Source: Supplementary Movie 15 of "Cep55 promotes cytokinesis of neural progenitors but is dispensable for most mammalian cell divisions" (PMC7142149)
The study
The authors ask whether Cep55 and the ESCRT-III membrane-cutting machinery, including the subunit Chmp4B, are needed for abscission, the final separation of daughter cells, in different mouse cell types. They use knockout mice, cultured cells and siRNA knockdown.

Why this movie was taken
It is the control for a Chmp4B knockdown experiment. It shows a wild-type neural progenitor cell (NPC), from a culture derived from embryonic day 13.5 mouse cortex, treated with pooled control (non-targeting) siRNAs. Adherent NPCs for live imaging were grown on glass-bottom dishes; adherent cultures used a poly-D-lysine and laminin coating. It is a single panel of label-free transmitted light in greyscale (called bright-field by the authors, taken with a 20x phase objective), so no fluorescent marker is present. The clock runs from -10 to 220 min, about 10 min per frame; what time zero marks is not stated. Scale bar 10 µm. Arrows, where drawn, are the authors' marks for the intercellular bridge, the thin link between daughter cells.

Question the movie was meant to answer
How does an NPC treated with control siRNA behave during division, and what becomes of any link between its daughter cells?

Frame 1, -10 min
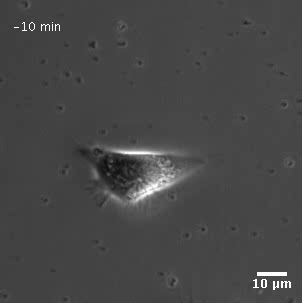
A single cortical neural progenitor, isolated on an adhesive coating and dosed with non-targeting siRNA, is still spread and undivided, so its Chmp4B supply should be intact. To divide, such a cell loosens its adhesions, rounds up by stiffening its actomyosin cortex, separates its chromosomes on a spindle and pinches in two with a contractile ring. The ring leaves a thin intercellular bridge packed with microtubules around a midbody. In well-studied cell lines, Cep55 at the midbody helps recruit ESCRT-III, whose Chmp4B filaments narrow the membrane until it is cut. This control shows how the bridge fares with that machinery present, the baseline for judging Chmp4B loss.

Here the progenitor is anchored as a triangle about 40 µm long, drawn out into two tapering processes, with granular cytoplasm and no furrow or daughter cell. Fine fibres fringe its lower margin, most likely retraction fibres left attached to the substrate as that edge withdraws, and the bright phase halo along its sides suggests the body is thickening. Together these fit a cell beginning to round for mitosis, though ordinary migration could also produce a retracting edge, and the chromosomes cannot be made out without a label.

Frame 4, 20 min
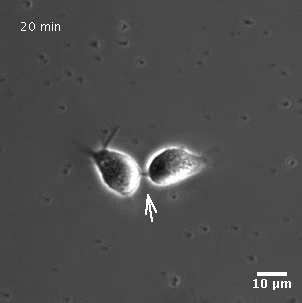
The progenitor has completed furrowing and is now two daughters joined by a thin bridge, so membrane cutting is the step still to come. It was still triangular at 0 min, a compact, smooth-edged ovoid at 10 min, and divided by 20 min. This supports the earlier reading of mitotic rounding over migration. Chromosome separation and ring constriction must have largely fallen within about the last 10 min, too fast for this sampling to catch the furrow.

The cell split across its long axis, and each daughter tapers outward near where a maternal process lay. Probably the spindle aligned with the mother's shape and retained adhesions, and the daughters are now respreading along those anchors. One also carries a thin new spike.

The arrowed link is only about 3 µm long. It presumably holds compacted spindle microtubules and a midbody where Cep55 and Chmp4B could assemble, though neither is visible. Nothing yet shows that it has been cut.

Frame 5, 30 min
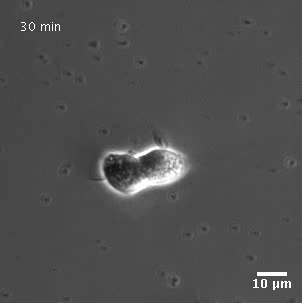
The two daughters have pulled back together instead of spreading apart, and now press against each other along a broad contact where the bridge was. The pair has shortened from about 37 to 28 µm. The left daughter has lost its tapered process and the spike beside it, leaving one thin fibre on its outer side, while the right daughter's tip is blunter. The earlier suggestion of respreading along the old anchors therefore looks premature, since those attachments were short-lived.

Probably weak outer adhesions gave way and cortical tension drew the cells inward, perhaps helped by cadherin contacts or by the bridge acting as a tether. The right daughter has also put out a small fan-like protrusion from its upper side, probably new actin-driven exploration.

Two apposed cells remain the likelier reading, because a full gap crossed by a thin bridge was open 10 min ago. In human fibroblasts a furrow regresses only if disturbed at early ingression stages [PMC5823655]. The cleft still seen at the junction is weak evidence, since a binucleate cell after regression could also be two-lobed. With the bridge hidden, this frame cannot show whether it has been cut.

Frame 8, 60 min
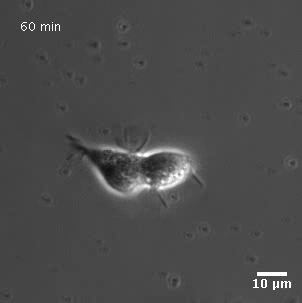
The daughters are respreading after mitosis while staying pressed together, so they are regaining adhesion before visibly separating. The left daughter leads. By 40 min it has pushed a broad, spiky front outward, and by 60 min this is a tapering process with a forked tip, lengthening the pair from about 28 to 41 µm. Probably Rac-driven actin assembly and new integrin contacts with laminin are replacing mitotic cortical tension.

The right daughter stays compact and mostly samples its surroundings. Its upper fan is gone by 50 min, and by 60 min thin spikes project from its outer end and its lower side near the junction. A separate ribbed fan now rises from the upper cleft, straddling the boundary, so its owner is uncertain. This turnover suggests exploratory protrusions that have not yet matured into stable anchors.

The contact remains 8–10 µm wide. The notch and a paler band between the darker bodies fit two apposed cells but do not prove it: in the study's companion Chmp4B-knockdown movie, a similarly clefted pair later merges into one outline and never comes apart. A bright body seen near the junction at 40 min is probably a vesicle or vacuole, though a bleb or midbody material is possible. The bridge remains hidden, leaving abscission undecided.

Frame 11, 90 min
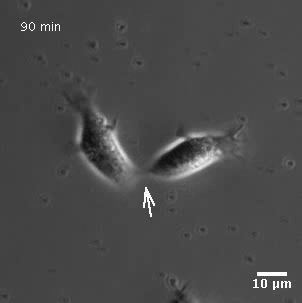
The daughters are now crawling apart, and their shared contact has peeled down to a faint link, so they most likely stayed two cells throughout. Their broad contact narrowed from 8–10 µm at 60 min to about 6–7 µm at 70 and 3–4 µm at 80, and by 90 min the bodies stand some 4 µm apart. Furrow regression is now unlikely but not formally excluded, because a binucleate cell can pull itself in two by traction, called cytofission, and no nuclei are labelled here.

Separation sped up once the right daughter polarised. It still had a fan on its lower side at 70 min, but by 80 min it had stretched out with a spiky front at its outer end. With each cell leading away from the junction, traction probably overcame the remaining adhesion, and their diverging headings opened the pair into a V.

The arrowed link is probably the original bridge re-exposed, though a trailing membrane strand could look similar. Its faintness leaves its continuity, and so abscission, unsettled. In HeLa cells, pulling on the bridge delays ESCRT-III assembly and cutting [PMC9730121], so this traction need not hasten severing.

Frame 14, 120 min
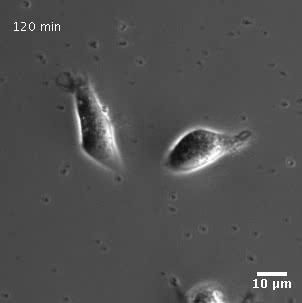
The daughters now appear to be fully separate, so in this control progenitor abscission was probably complete about 80 min after the furrow had closed. The faint link present at 90 min is undetectable by 100 min, when the cells stand roughly 9 µm apart. The gap reaches about 13 µm at 110 min and then hardly grows. The right daughter's pointed inner end also becomes blunter, as expected if a tether was released and cortical tension drew the stump in.

With Chmp4B presumably intact, ESCRT-III cutting is the likeliest cause, but traction could have snapped a weakened bridge, or a cut may have come earlier and left only a clinging strand. A thread too thin for phase contrast is also possible, though the wide gap makes it less likely.

Each daughter keeps extending outward. Side fans, including one on the left daughter's junction-facing flank, enlarge by 110 min and vanish by 120 min, while processes persist at the outer ends, suggesting that polarity is consolidating there.

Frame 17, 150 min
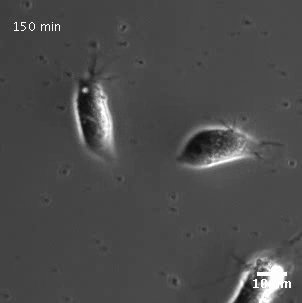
The daughters are now migrating as independent cells, and their separation reinforces the conclusion that abscission is complete. The gap stays near 14 µm until 130 min, widens to about 19 µm by 140 min and reaches roughly 21 µm by 150 min, with no visible thread. A tether too thin to resolve is therefore less likely, though what made the cut remains unseen.

Both cells withdraw their junction-facing ends by about 4 µm, probably through myosin contraction and release of rear adhesions. The left daughter's outer end scarcely advances, so its body shortens from about 32 to 27 µm. The right daughter's cytoplasm fills the base of its former process, making its front broader.

The outer processes themselves are not stable: by 150 min thin spikes, probably filopodia, have replaced the left daughter's looped tip and the right daughter's stalk, whose extensions also swing direction. Polarity thus persists at those ends while individual protrusions turn over.

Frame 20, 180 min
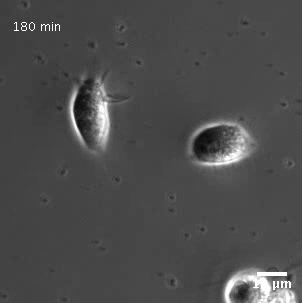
The daughters remain separate but have slowed outward travel, and their gap now widens mainly because they are contracting. It grows from about 21 to 28 µm with no visible link, further supporting completed abscission.

The right daughter withdraws its junction-facing end by about 5 µm while its outer end stays nearly in place, shortening from about 27 to 20 µm. It puts out side spikes at 160 min and keeps a ruffled outer fringe at 170, but by 180 it is a smooth ovoid with a small blunt tip. Myosin contraction has probably outpaced actin-driven protrusion. Mitotic rounding is unlikely so soon after division. The left daughter shifts its spikes from its outer tip to its outward flank, then toward its sister, so the polarity I described as persistent was only provisional.

A neighbour at the field edge, elongated at 160 min, is rounded at 170, leaving a beaded strand where its process lay. A second rounded, granular body is pressed against it at 170 and 180 min, partly out of view. This could be a sister after division, a separate cell or a large bleb. The tracked mother took about 20 min to go from spread to divided, so division within 10 min seems fast, and simple detachment could also round a cell.

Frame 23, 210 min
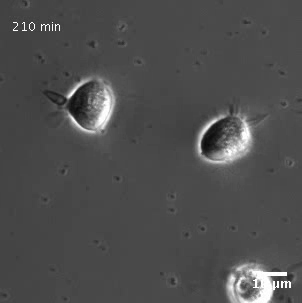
Both daughters are now compact, weakly polarised cells that probe in changing directions instead of travelling apart. The left daughter shortens steadily from about 24 to 17 µm, roughly half of it by 190 min, and the right from about 20 to 17 µm. Probably cortical myosin tension is exceeding weak integrin anchorage, though imaging stress could also promote rounding.

The left daughter's sister-facing spike broadens into a ribbed fan at 190 min, collapses to a stub by 200, and is replaced at 210 by a looped process about 8 µm long on the opposite flank. The body tapers toward its base, so the process may be anchored and pulling. The right daughter's spikes move from its lower side to its upper and outer sides. Rac-driven actin assembly is probably being reassigned around each cortex.

The gap stays near 28 µm with no visible link, so abscission still appears complete. The neighbour remains rounded and extends a spike at 200 min. The second body beside it is still partly visible at 190 min but out of view by 200, so whether that neighbour divided cannot be decided.

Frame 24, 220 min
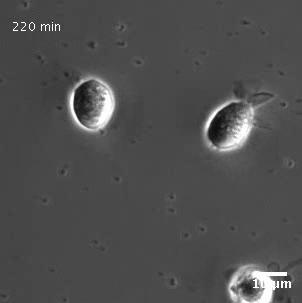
The right daughter has repolarised and resumed crawling while its sister has gone quiet, so the two cells now act independently. The thin outer spike of 210 min, or one replacing it, is now a looped process about 7 µm long beside a blunter blade. The body narrows toward this pair and shifts about 4 µm the same way, its rear edge following. Probably actin-driven extension gained adhesion to laminin and myosin pulled the body along, so its compact state was a reversible pause.

The left daughter has lost its looped process and the taper at its base, leaving a smooth ovoid. That supports the process having been under tension, but its anchorage was brief.

The gap stays near 28 µm with no visible link. The bridge-like strand was last seen at 90 min, and two hours of separation without rejoining make completed abscission the best reading, though Chmp4B's role in the cut was not observed. The neighbour stays rounded with no furrow in view, but with its former companion body outside the field this says little about whether it divided.

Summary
A dividing progenitor first gives up its adhesion, then rebuilds it as two cells. Here the mother is spread at -10 and 0 min, rounds by 10 min, and by 20 min has become two daughters joined by a short bridge. In other cells, such a bridge holds microtubules and a midbody where Cep55 helps recruit ESCRT-III, including Chmp4B, to cut the membrane; none of these can be seen here. The daughters press together at 30 min, hiding the bridge, then respread from 40 to 60 min, probably as Rac-driven actin and integrin contacts with laminin recover. As they polarise away from each other, their contact narrows from 70 to 80 min, leaving a faint link at 90 min that is gone by 100 min. The gap reaches about 13 µm at 110 min and 28 µm by 180 min. Both cells then contract into compact bodies, probably through cortical myosin, until the right daughter resumes crawling at 220 min.

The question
The control-treated progenitor divides into two daughters, and their link disappears, most likely through completed abscission. The bridge is seen at 20 min, a faint link at 90 min, and none from 100 min onward, while the cells move apart without rejoining. The movie answers the question clearly for separation, but only partly for the bridge. Cell contact hides it from 30 to 80 min, so the cut could have come earlier, with the 90 min link being a leftover strand. An earlier cut would be plausible: in E13.5 mouse cortex explants, the bridge's microtubules disassemble on average 47 min after the midbody forms [PMC9603694]. Traction could also have broken the link, and without labelled nuclei a regressed furrow followed by cytofission is unlikely but not excluded. In the companion Chmp4B-knockdown movie a similarly clefted pair merges and is still one unit at 1,200 min, so lasting separation, not the cleft, is what sets this control apart. One cell per condition cannot show that Chmp4B made the cut or that this timing is typical; that needs many cells of each kind.

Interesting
1. The daughters pull together at 30 min, shortening from about 37 to 28 µm despite a formed bridge. This could reflect lost outer anchorage, cadherin adhesion or bridge tension. The shortening is clear, the cause uncertain. Blocking N-cadherin or cutting the bridge by laser would separate these causes.

2. The link vanishes just after the right daughter polarises outward by 80 min. Traction might help break a weakened bridge, as migration does in human fibroblasts that have lost their midbody [PMC5823655], although tension delays abscission in HeLa cells [PMC9730121]. The timing is suggestive, but from one event. Membrane and tubulin reporters with Chmp4B imaging and traction measurement, with and without myosin inhibition, could test it.

3. Both daughters and a neighbour become rounded between about 160 and 210 min. Shared causes could be weakening laminin adhesion or imaging stress; coincidence, or a normal pause in migration, is also possible, and the neighbour, with a second rounded body beside it at 170–190 min, may have a different cause such as division. The companion knockdown cell also rounds up repeatedly later, so rounding is not peculiar to this field. The rounding is clear, a common cause only a guess. Lower light doses, unimaged fields and altered laminin density would help decide.

